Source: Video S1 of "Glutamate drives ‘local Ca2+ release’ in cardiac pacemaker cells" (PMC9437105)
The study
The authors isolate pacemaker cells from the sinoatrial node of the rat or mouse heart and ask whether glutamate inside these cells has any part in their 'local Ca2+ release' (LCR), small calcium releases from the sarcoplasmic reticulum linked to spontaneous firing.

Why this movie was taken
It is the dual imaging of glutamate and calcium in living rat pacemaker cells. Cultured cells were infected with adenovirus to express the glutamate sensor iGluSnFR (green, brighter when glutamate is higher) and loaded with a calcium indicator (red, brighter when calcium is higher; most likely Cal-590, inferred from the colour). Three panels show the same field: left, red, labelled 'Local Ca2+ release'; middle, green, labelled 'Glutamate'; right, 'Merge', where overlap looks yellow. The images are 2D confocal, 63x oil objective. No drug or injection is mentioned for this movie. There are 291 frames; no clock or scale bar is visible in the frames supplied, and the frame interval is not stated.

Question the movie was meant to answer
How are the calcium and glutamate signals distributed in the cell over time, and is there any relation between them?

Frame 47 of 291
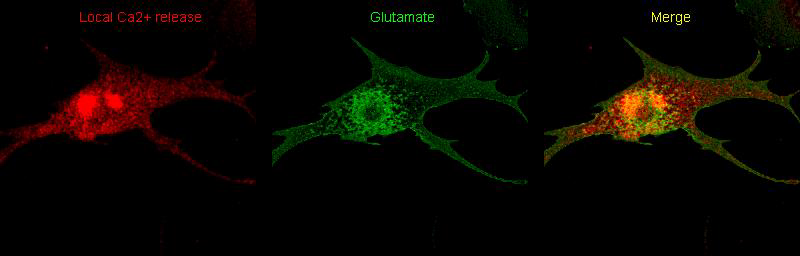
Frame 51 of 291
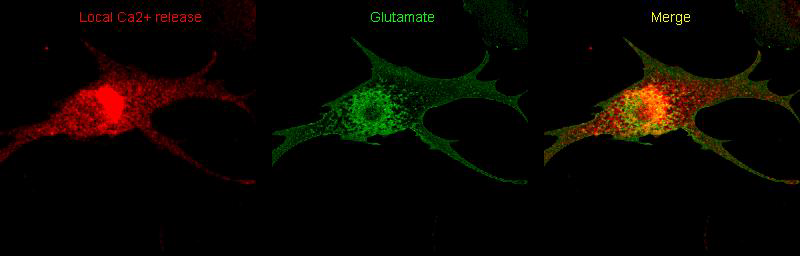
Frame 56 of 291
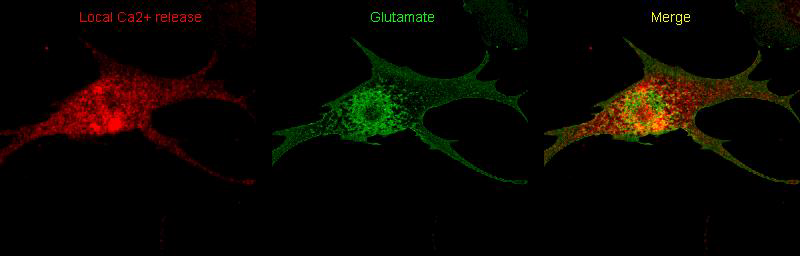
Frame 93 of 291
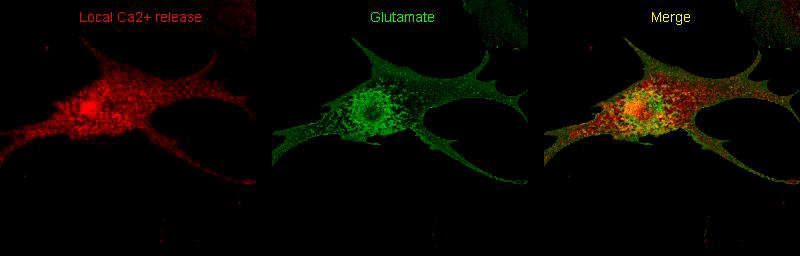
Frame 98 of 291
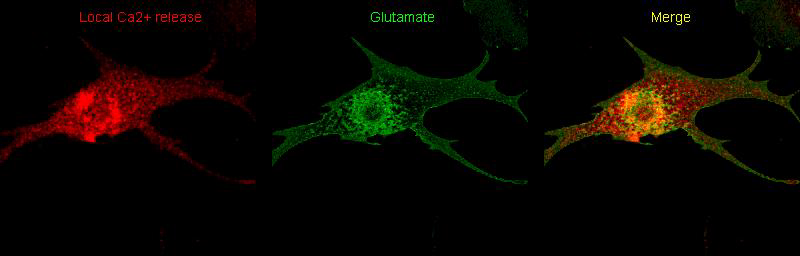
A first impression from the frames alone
Ca2+ release circulates around the nucleus repeatedly in the same rotational sense. Frames show active zones stepping around the probable nucleus in one sense at 31-58 (a full circuit), 157-184, 198-214 and 255-267. Other rounds (near 93-105 and 140-149) break the order, so direction is favoured but not fixed. Pacemaker LCRs are usually described as brief, local, subsurface events, so a slow, re-entry-like path around the nucleus is not predicted by the background. Inference: perinuclear SR/ER acts as a ring of excitable release sites, with refractory store behind the front setting direction. Ordered firing of separate clusters, or a path partly above or below the focal plane, remains possible.

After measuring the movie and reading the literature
Calcium waves around nucleus show no fixed rotation
In one heart pacemaker cell, calcium waves spread along the rim of the nucleus, but only 2 of 9 large events on one flank ran purely in the claimed direction, so repeated same-way circling is not supported.

Three things cannot be tested here: the mechanism, any path outside one optical plane, and repetition, since there is one cell and no second movie. The claim that can be tested, repeated rotation in one sense, is not supported.

The first reader saw calcium release stepping around the nucleus of a cultured rat pacemaker cell and proposed a re-entry-like wave. Part of that is right. Releases concentrate in a perinuclear ring, and some are moving fronts: in frames 252-276 one sweeps clockwise along the flank through about 100 degrees in 8 frames. The glutamate channel does not follow it, which argues against movement or focus shift.

Direction is mixed. Of 9 flank events, 2 ran clockwise only, 3 spread both ways from mid-flank, 3 ran wholly or mainly anticlockwise and 1 had no order. Of the four rounds the reader named, one contains a confirmed one-way run, and it is not a full circuit. In the showpiece round, 31-58, the flank ignites ahead of the left-lobe front, and the 260 degree sector lights after 280 and 300 with all four ring centres. Two blobs with a gap are visible at frame 47. The margins are only about 1-2 frames, and faint signal lies in the gap, so a weak bridge is possible.

Some measurements favour the reader. The rotation index is positive in bursts 30-62 (+0.22) and 250-273 (+0.58), and whole-movie asymmetry is positive. But 4 of 14 bursts are positive, p=0.57, or 0.49 when weighted by amplitude. Neighbouring sectors fired in order 25 times clockwise and 22 the other way, and the longest chain is not beyond chance. A weak bias cannot be excluded with so few bursts. Sector coupling itself is not above shuffle (p=0.26), which goes against my reading too; evidence for spread rests on individual fronts.

The simplest account is several recurrent foci launching short wavelets from varying starts. Calcium-induced calcium release is an inference. Propagating, splitting and colliding releases in pacemaker cells are already described (PMC5500000), leaving only the perinuclear setting as different. Recovery-limited spread between neighbouring sites is a lead: the decisive subset gave p=0.14.

The source paper uses the movie for spatial overlap. Figs 1 and 2, the text passages and all supplement legends contain no analysis of direction.

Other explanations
1) Re-entry around the nucleus with a preferred sense: for, positive index in 30-62 and 250-273, one clean 100 deg run; against, flank ignition ahead of the front, 3 two-way and 3 reverse events of 9, no significant bias. About 0.04; a weak bias without re-entry about 0.1. 
2) Phase-ordered foci with no conduction at all: for, sector coupling not above shuffle; against, graded arrival along the flank in 250-272, 168-188 and 222-240. About 0.08. 
3) Front passing above or below the plane and re-emerging at the flank: for, faint link signal; cannot be tested in one plane. About 0.08; would not explain mixed directions. 
4) Motion, focus or compression artefact: against, glutamate-channel traces at the same sites do not follow Ca2+ (r -0.07 to 0.12). Below 0.02.

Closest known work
Nearest: PMC5500000 (opened, passages): 2D imaging of rabbit and guinea-pig pacemaker cells; LCRs are heterogeneous sparks or locally propagating waves with birth, splitting, collision and merging, attributed to CICR. Same: moving, splitting, meeting local releases. Left as new: only the perinuclear ring location in a cultured rat cell, seen in one cell. 
PMC11592670 (opened, passages): LCRs as wavelets passing between RyR clusters; same mechanism, peripheral network and model. 
PMC5612473, PMC3069979, PMC6373492: search hits only, not opened. Searches for circular or perinuclear waves returned no circumnuclear rotation in a pacemaker cell; limited to open papers.

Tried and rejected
Tests of a fixed sense: sign-flip on burst index, amplitude-weighted sign-flip, sector-order shuffle, longest chain; none significant. Connected-component tracking rejected because separate foci fuse, so its 606 deg for 30-76 is not a measured rotation. Recovery-limited spread: not established (p=0.14 in the decisive subset). Glutamate correlation: none seen. Not run: speed in um/s, 3D path, drug block, other cells.

